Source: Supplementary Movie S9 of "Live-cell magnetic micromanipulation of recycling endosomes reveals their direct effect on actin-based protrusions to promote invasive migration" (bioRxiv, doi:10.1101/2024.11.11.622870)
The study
The authors use a magnetic tip to apply force to Rab25, a regulator of recycling endosomes, inside living A2780 human ovarian cancer cells, and test what its position does in the cell.

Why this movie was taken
It follows a RhoA activity probe while the magnet is used. Cells on fibronectin-coated glass express Rab25 from its own gene, switched on with doxycycline and fused to mCherry and an anti-GFP nanobody (NBGFP-mCh-R25, orange). Microinjected GFP-coated magnetic nanoparticles (GFP-MNPs, green) bind the nanobody. The probe iRFP670(3x)-RBD(4x) (purple to orange-yellow colour scale) reports active RhoA by where it gathers. Spinning-disk confocal. After a title card there are six panels: top, GFP-MNPs + Rab25; active RhoA + brightfield, where the magnetic tip is a dark shadow ("+ Magnet" label); GFP-MNPs + active RhoA, with the authors' yellow arrowheads. Bottom, Rab25; active RhoA; GFP-MNPs. About 26 min, clock in min:s. Scale bar probably 20 µm (from Figure 6C).

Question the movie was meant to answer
With the magnet in place, does the distribution of Rab25, the nanoparticles or the active RhoA probe change, and if so where and when?

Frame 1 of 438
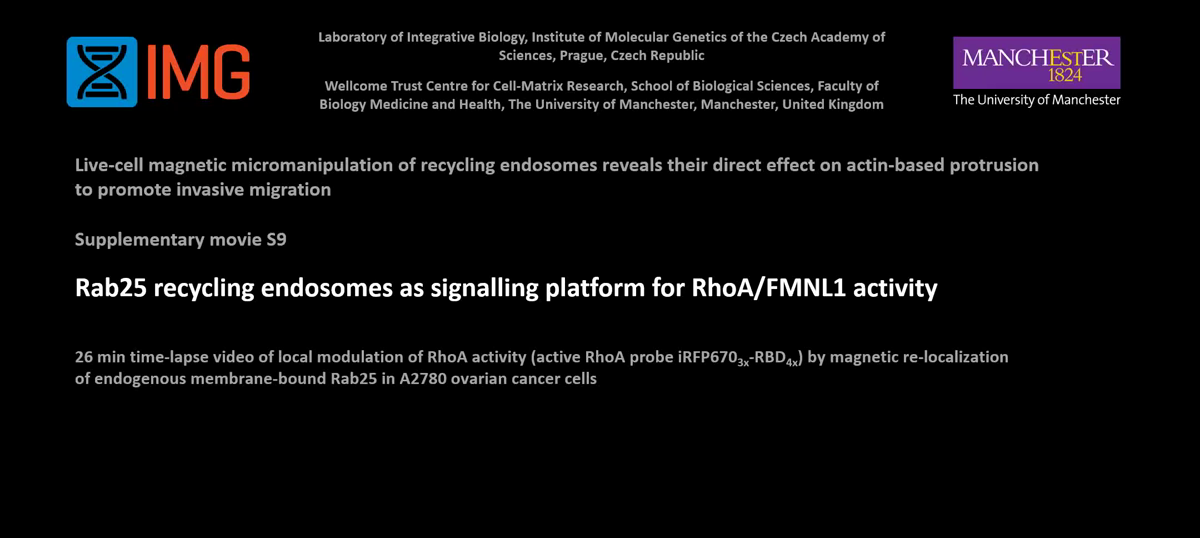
The system is the Rab25 recycling pathway of A2780 ovarian cancer cells. Rab25, a Rab11-family GTPase, sits in its GTP-bound form on recycling endosomes, which return internalised cargo to the plasma membrane. In other work on these cells, Rab25 associates with α5β1 integrin, the fibronectin receptor, which recycles from Rab25 vesicles at the front of migrating cells [PMC3507630]. RhoA is a second switch: when loaded with GTP it binds effectors such as formins, which build unbranched actin filaments, and ROCK, which activates myosin. The RBD probe binds GTP-loaded Rho, so local enrichment suggests local activity, although thicker cytoplasm or more membrane could also raise its signal. If this RBD is the usual rhotekin domain, it also binds RhoB and RhoC [PMC8445605], and RhoB lives partly on endosomes [PMC5852563], so a probe spot on endosomes need not be RhoA.

The experiment asks whether moving Rab25 is enough to move Rho activity. The nanobody on Rab25 holds the GFP-coated nanoparticles, so a magnetic pull on the particles should drag Rab25 and probably its attached membrane. If Rab25 membranes bring or recruit RhoA activators, the probe should gather after Rab25 arrives; if not, it should stay independent of it.

No cell is visible yet. This title card gives the authors' conclusion, that Rab25 endosomes are a platform for RhoA/FMNL1 (a formin) signalling, but the starting state of Rab25, particles and probe remains unknown.

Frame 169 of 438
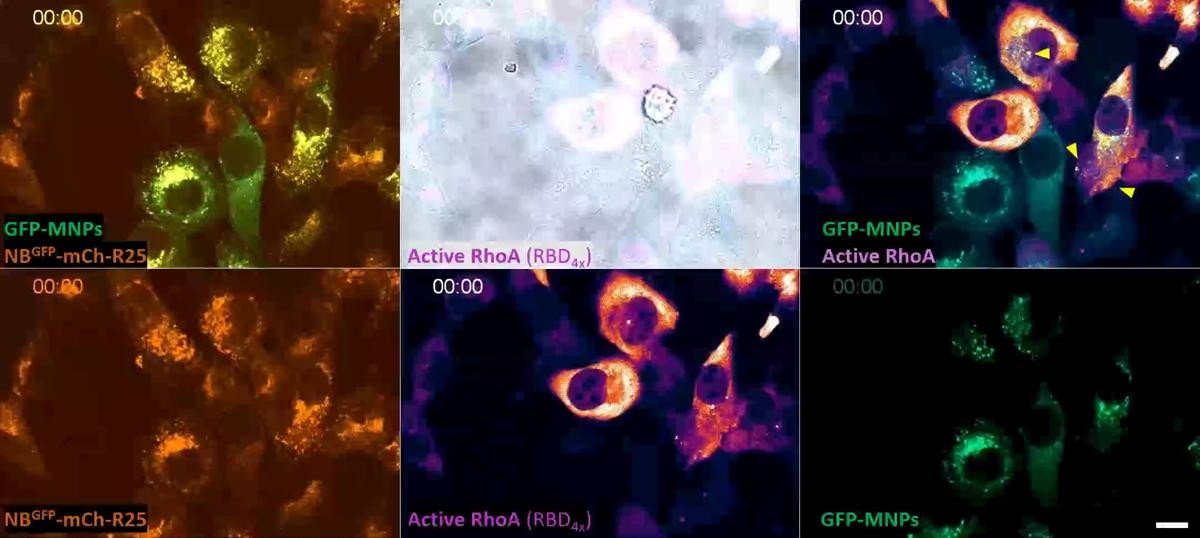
Before any pull, the nanobody is already coupling particles to Rab25 membranes. In several cells GFP-MNPs form puncta that overlap Rab25 clusters around the nucleus, where recycling endosomes commonly gather. One elongated cell with weak Rab25 instead holds its particles diffusely through the cytoplasm, which suggests that punctate capture depends on having enough Rab25.

The RhoA probe is strong in only a few cells, mostly as a cytoplasmic pool excluded from nuclei. That brightness probably reflects expression level and cell thickness more than RhoA-GTP. Small probe spots, such as the one over the nuclear region of the upper round cell and those near the lower end of the spindle-shaped cell, are better candidates for local activity, although aggregates are possible.

Those two cells carry both particles and probe, so they can test the link. The neighbouring oval cell has probe but no evident particles, making it a useful internal comparison. The clock reads 00:00 with no tip visible, so this is the baseline.

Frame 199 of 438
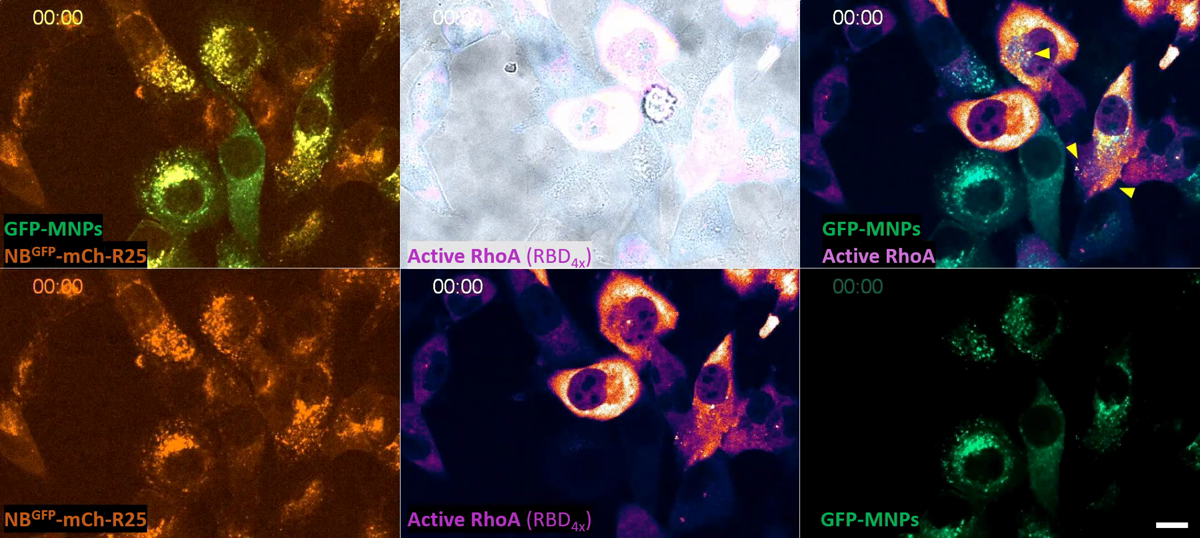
The system has not visibly changed: the clock still reads 00:00, no magnetic tip is present, and every Rab25 cluster and particle cluster keeps its place. This is the same baseline image held on screen, so its stillness says nothing about how stable the endosomes or RhoA activity are. The faint probe signal that becomes clearer in dim cells is video compression settling, not RhoA switching on.

The held view does sharpen the starting point. In the upper round cell, the compact probe spot marked by an arrowhead lies at the nuclear margin, within the area where Rab25 and particles already cluster. Active RhoA may therefore be near Rab25 membranes before any pull, although overlap at this scale cannot show that they share a membrane. The informative test will be whether the probe gathers further, or moves along with Rab25 and the particles, once the magnet arrives.

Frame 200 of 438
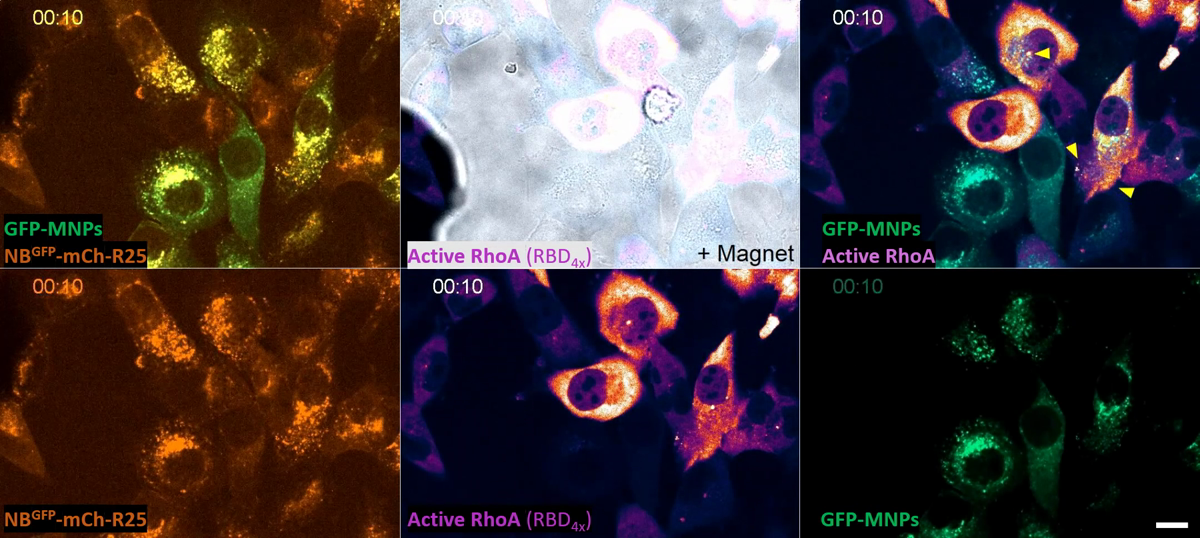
The magnetic pull begins here: the tip now stands beside the cells at 00:10, but neither Rab25 nor RhoA activity has visibly responded. Particles and Rab25 keep their perinuclear clusters in the large round cell, the upper round cell and the spindle-shaped cell, with no shift toward their tip-facing sides. The compact probe spot at the nuclear margin of the upper round cell also stays in place, and any change in its brightness is within flicker.

A lag is expected. Recycling endosomes are tethered by motors to microtubules and crowded by other organelles, so the pull probably has to work against these attachments and cytoplasmic drag. Force also falls steeply with distance. The large round cell is about one cell width from the tip's visible edge, the upper round cell about two and the spindle-shaped cell about three, so any response should be strongest in the large round cell.

The cells under the tip's shadow have Rab25 but no evident particles, so they should feel little pull and can show whether the tip alone disturbs Rab25. Elsewhere, a specific response should build on the tip-facing side.

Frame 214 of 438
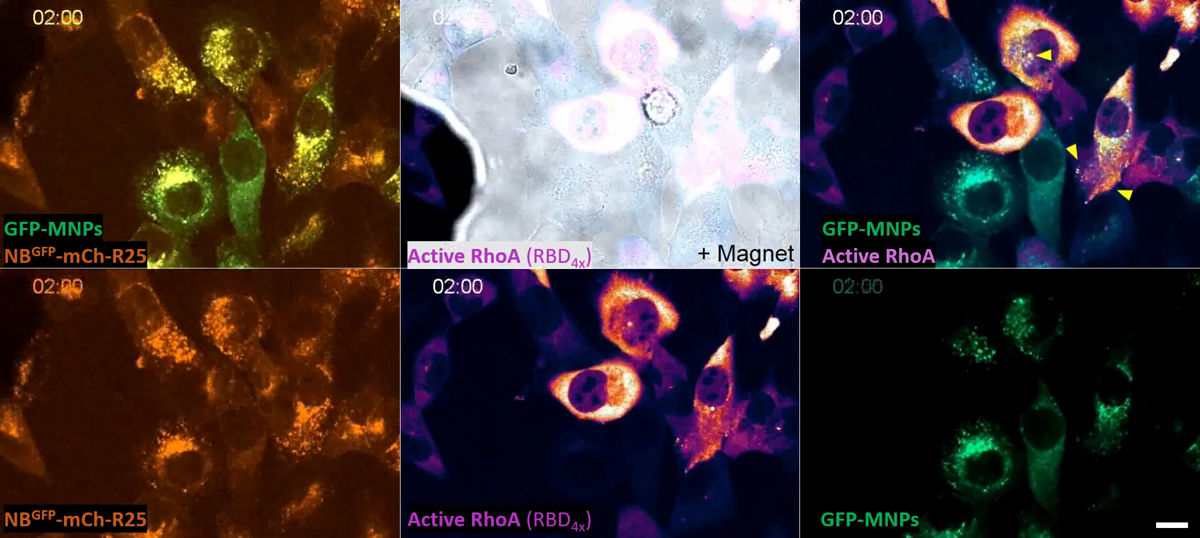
Rab25 membranes and RhoA activity have not visibly answered the pull by 02:00, although the tip has crept about 12 µm closer (if the bar is 20 µm), so force should be rising. In the large round cell, particles and Rab25 keep the perinuclear crescent they had at baseline. It lies along one flank of the nucleus rather than facing the tip, and its centre moves by about 1 µm at most. In the upper round cell both already favoured the tip-facing side of the nucleus before the magnet arrived, with roughly nine tenths of the particle signal and four fifths of the Rab25 signal there, and neither share grows. Their sidedness therefore reflects the cell's own organisation, probably its microtubule array, more than force.

The compact probe spot at the nuclear margin of the upper round cell stays put. The spindle-shaped cell keeps about eight probe puncta along its flat side lobe and lower edge, and none clearly form or travel. The oval cell without evident particles keeps its diffuse probe pool. Cells with diffuse particles show no clear redistribution. If these membranes are being pulled, tethers and drag are so far holding them.

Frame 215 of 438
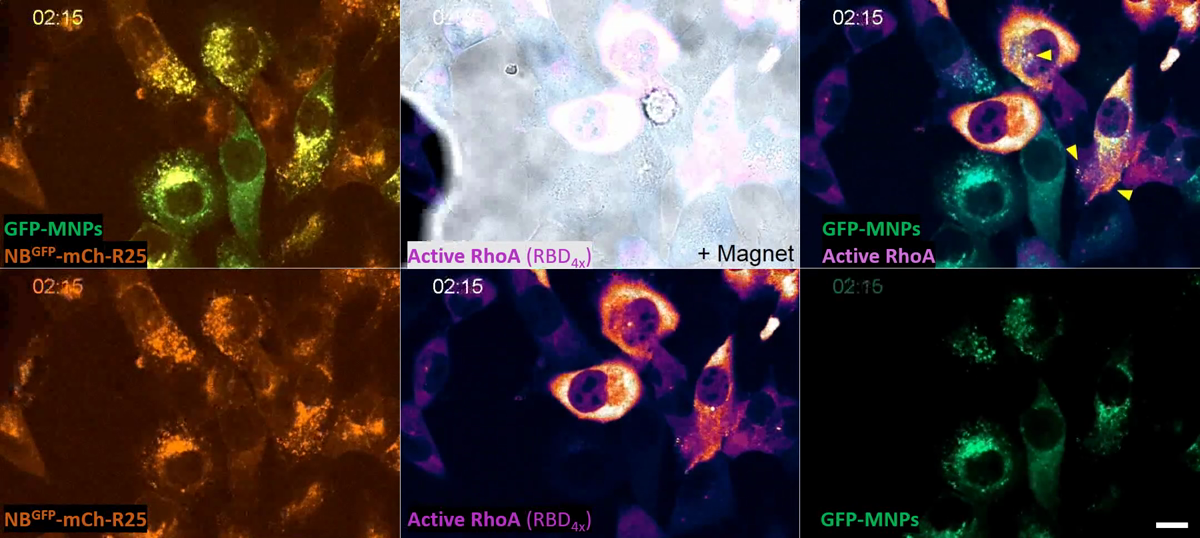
The cells' Rab25 membranes and RhoA activity hold their arrangement over these 15 s, although the force acting on them has probably changed. The tip's shadow draws back by roughly a third of a cell width, most simply because the tip is being withdrawn or repositioned, which should weaken the pull slightly. No neighbouring cell moves with it, so the tip is not visibly dragging cells or substrate.

In the large round cell, particles and Rab25 keep their shared perinuclear crescent, with no recoil. None is expected, since the crescent had not moved toward the tip beforehand. In the upper round cell both remain on the tip-facing side in the same proportion, so this position does not depend on the force of the moment. Viscous cytoplasm, motors and microtubule tethers are the likelier hold.

The upper round cell's compact probe spot and the spindle-shaped cell's lower probe puncta also stay put, showing no new RhoA response.

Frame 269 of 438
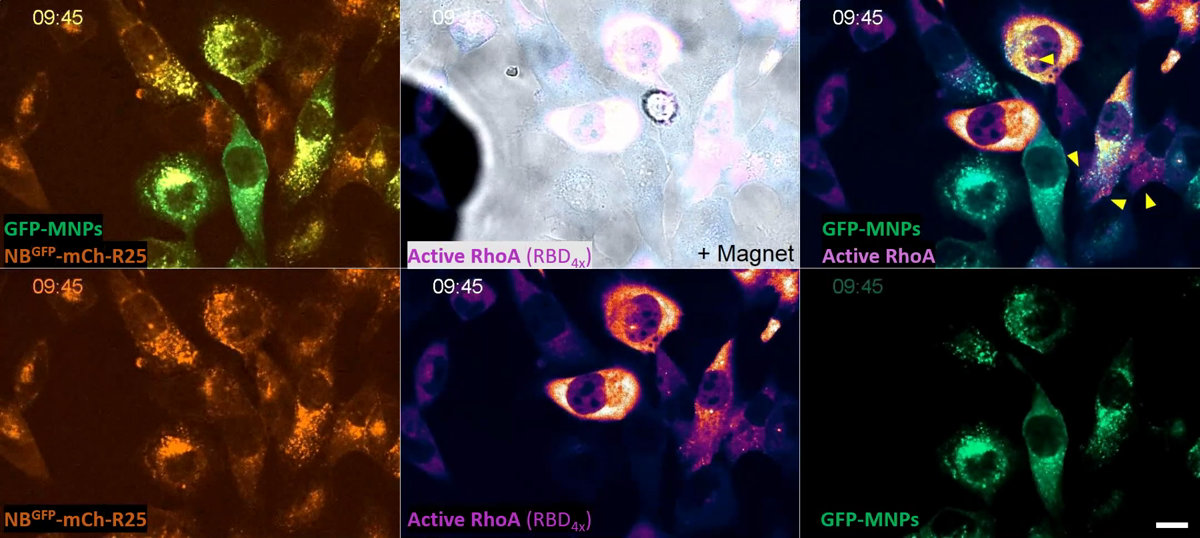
The probe pattern changes here mainly because its diffuse pool fades, and the gain in discrete puncta is clearest in a cell with almost no particles. The tip draws back until about 03:30, then advances by roughly 30 µm, past its earlier position. In the spindle-shaped cell, probe puncta number about eight, rise briefly near 04:40 and end at about six, while its flat side lobe loses more than half its probe. Edge retraction, bleaching or a rising focal plane could cause this loss. The dim neighbour goes from one or two puncta to about five. Its gain starts while the tip is farthest away, so a pull on Rab25 is an unlikely trigger there.

Rab25 and particles stay together. In the large round cell they condense beside the nucleus rather than crossing to the tip-facing edge. The upper round cell withdraws its lower end and opens a gap to its neighbours, while its particles spread a little around the nucleus and its probe spot persists, slightly elongated. Small probe-free holes near its lower edge are probably vacuoles. In the elongated cell beside it, a small compact Rab25 spot appears within the nuclear outline, still without matching probe. Particle signal rises in every loaded cell, even the one where it is diffuse, so brightness alone does not show accumulation.

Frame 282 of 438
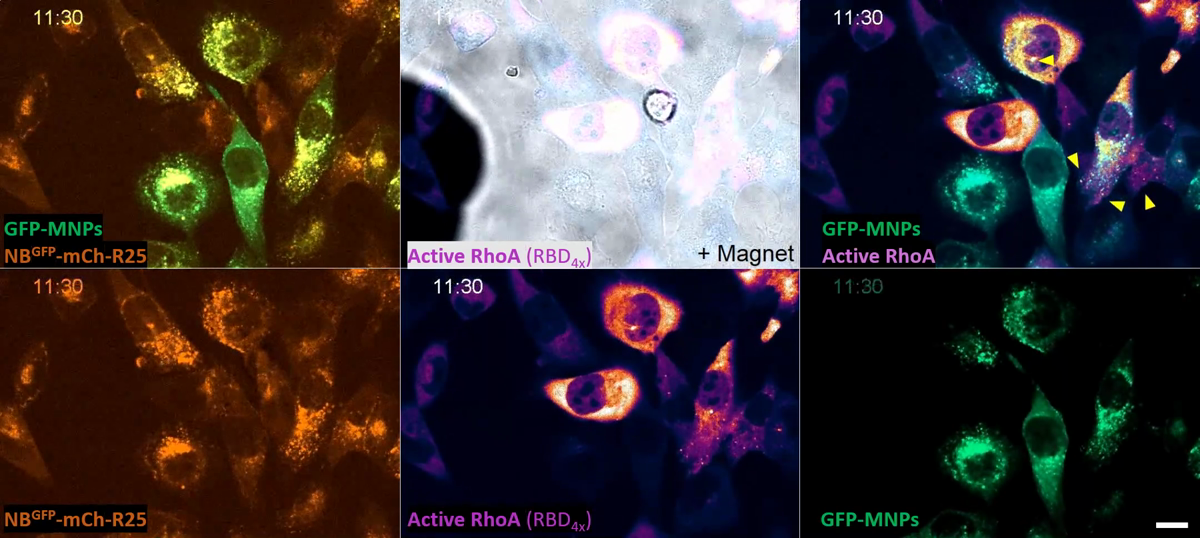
The system holds a near-steady state under a sustained pull: from 09:45 to 11:30 the tip stays put, and neither Rab25 nor RhoA activity visibly redistributes. In the large round cell, particles and Rab25 keep their shared cluster beside the nucleus. If the magnet pulls appreciably at this distance, microtubule tethers, motors and crowding are probably balancing it. The force may also simply be too weak.

In the upper round cell, the probe spot at the nuclear margin persists as a short streak, with only small changes in shape and brightness. The spindle-shaped cell and its dim neighbour keep their lower probe puncta, so these are not single-frame noise. Such persistence fits RhoA-GTP being renewed on lasting membranes, but probe aggregates would persist too. The oval cell without evident particles still shows a largely diffuse pool, although its brightness could hide weak puncta. With the tip still, this interval adds no evidence that force drives the probe pattern.

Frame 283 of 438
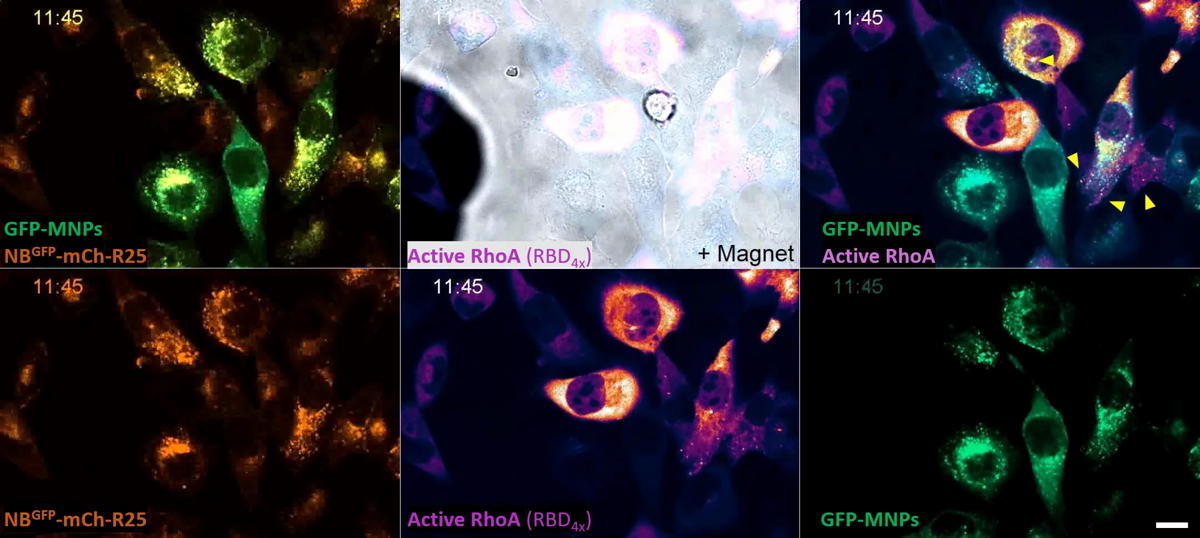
Rab25 membranes and RhoA activity do not visibly change over these 15 s, and the tip stays still. The abrupt fall in Rab25's diffuse signal is not cytosolic Rab25 moving onto endosomes. It also occurs in cell-free areas and in cells without particles, while the clusters keep their positions, so an offset in illumination, detection or display is the likely cause. Cells with weak Rab25 therefore only appear to lose it.

With the haze gone, Rab25's arrangement is easier to compare between cells. The upper round cell carries a crescent mainly on its tip-facing side, whereas the large round cell's dense cluster sits on one flank of the nucleus rather than at the edge nearest the tip. Such differing polarity suggests that each cell's own microtubule organisation still shapes where Rab25 gathers, even if the magnet contributes. The upper cell's probe spot and the spindle-shaped cell's lower puncta persist, without new recruitment.

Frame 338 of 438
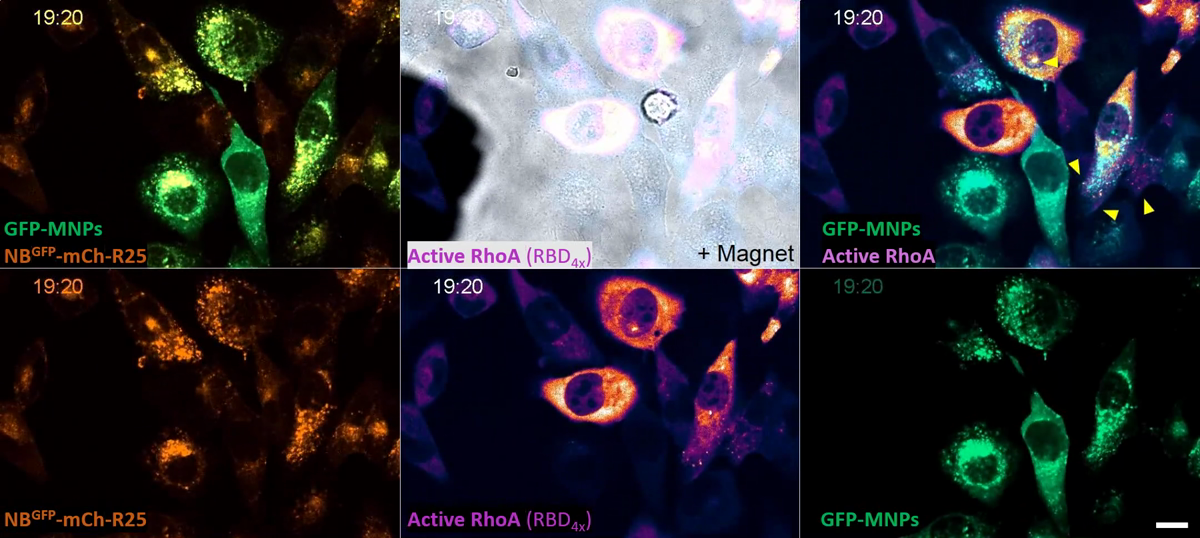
A compact Rab25 compartment grows in the elongated cell beside the upper round cell, and the Rho probe then gathers at it. The Rab25 spot, already faint within the nuclear outline, nearly doubles in displayed brightness between 11:45 and 19:20 and collects particles. The probe there rises clearly above its surroundings only from about 15:35, reaching about twice their level. That order fits recycling membranes bringing or recruiting Rho activators. However, a focal plane drifting upward onto membranes above the nucleus could reveal Rab25, particles and probe together.

In the upper round cell, the crescent loosens into Rab25 puncta reaching the cell edge, and the particles follow. About four fifths stay on the tip-facing side of the nucleus, slightly fewer than before, so there is no net pull toward the tip. By 15:35 both mark a thin spike at the lower edge, possibly a retraction fibre. Rab25 and particles also become more concentrated at the persistent probe spot, which does not brighten with them, so more Rab25 does not simply mean more active Rho.

The spindle-shaped cell narrows and keeps about five or six probe puncta in its lower part, where Rab25 and particles also lie. Diffuse probe fades in several cells, including the oval cell without evident particles, so bleaching or focus is likelier than RhoA switching off. The large round cell keeps its juxtanuclear Rab25 cluster.

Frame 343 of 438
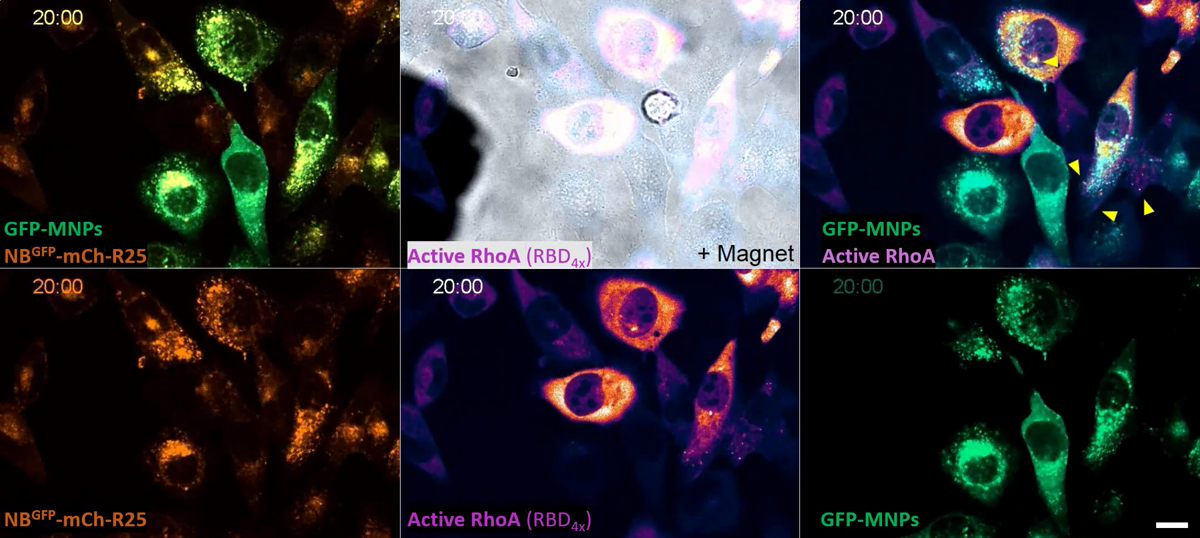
Rab25 membranes and RhoA activity hold steady over these 40 s, and the tip stays still, so this interval gives no new response to force. Rab25 and particles keep their shared puncta around the nucleus of the upper round cell, their juxtanuclear cluster in the large round cell and their accumulation in the lower spindle-shaped cell.

The upper cell's probe spot lies just inside the nuclear outline, probably on membranes above, below or in a fold of the nucleus. The spindle-shaped cell also keeps a compact bright spot just below its nucleus, separate from the smaller puncta further down. In other cells, cortical RhoA pulses often rise and fall within about a minute or two. The upper cell's spot has lasted far longer, so it better fits a lasting compartment with renewed RhoA-GTP, or a probe aggregate. Small brightness changes here are within flicker.

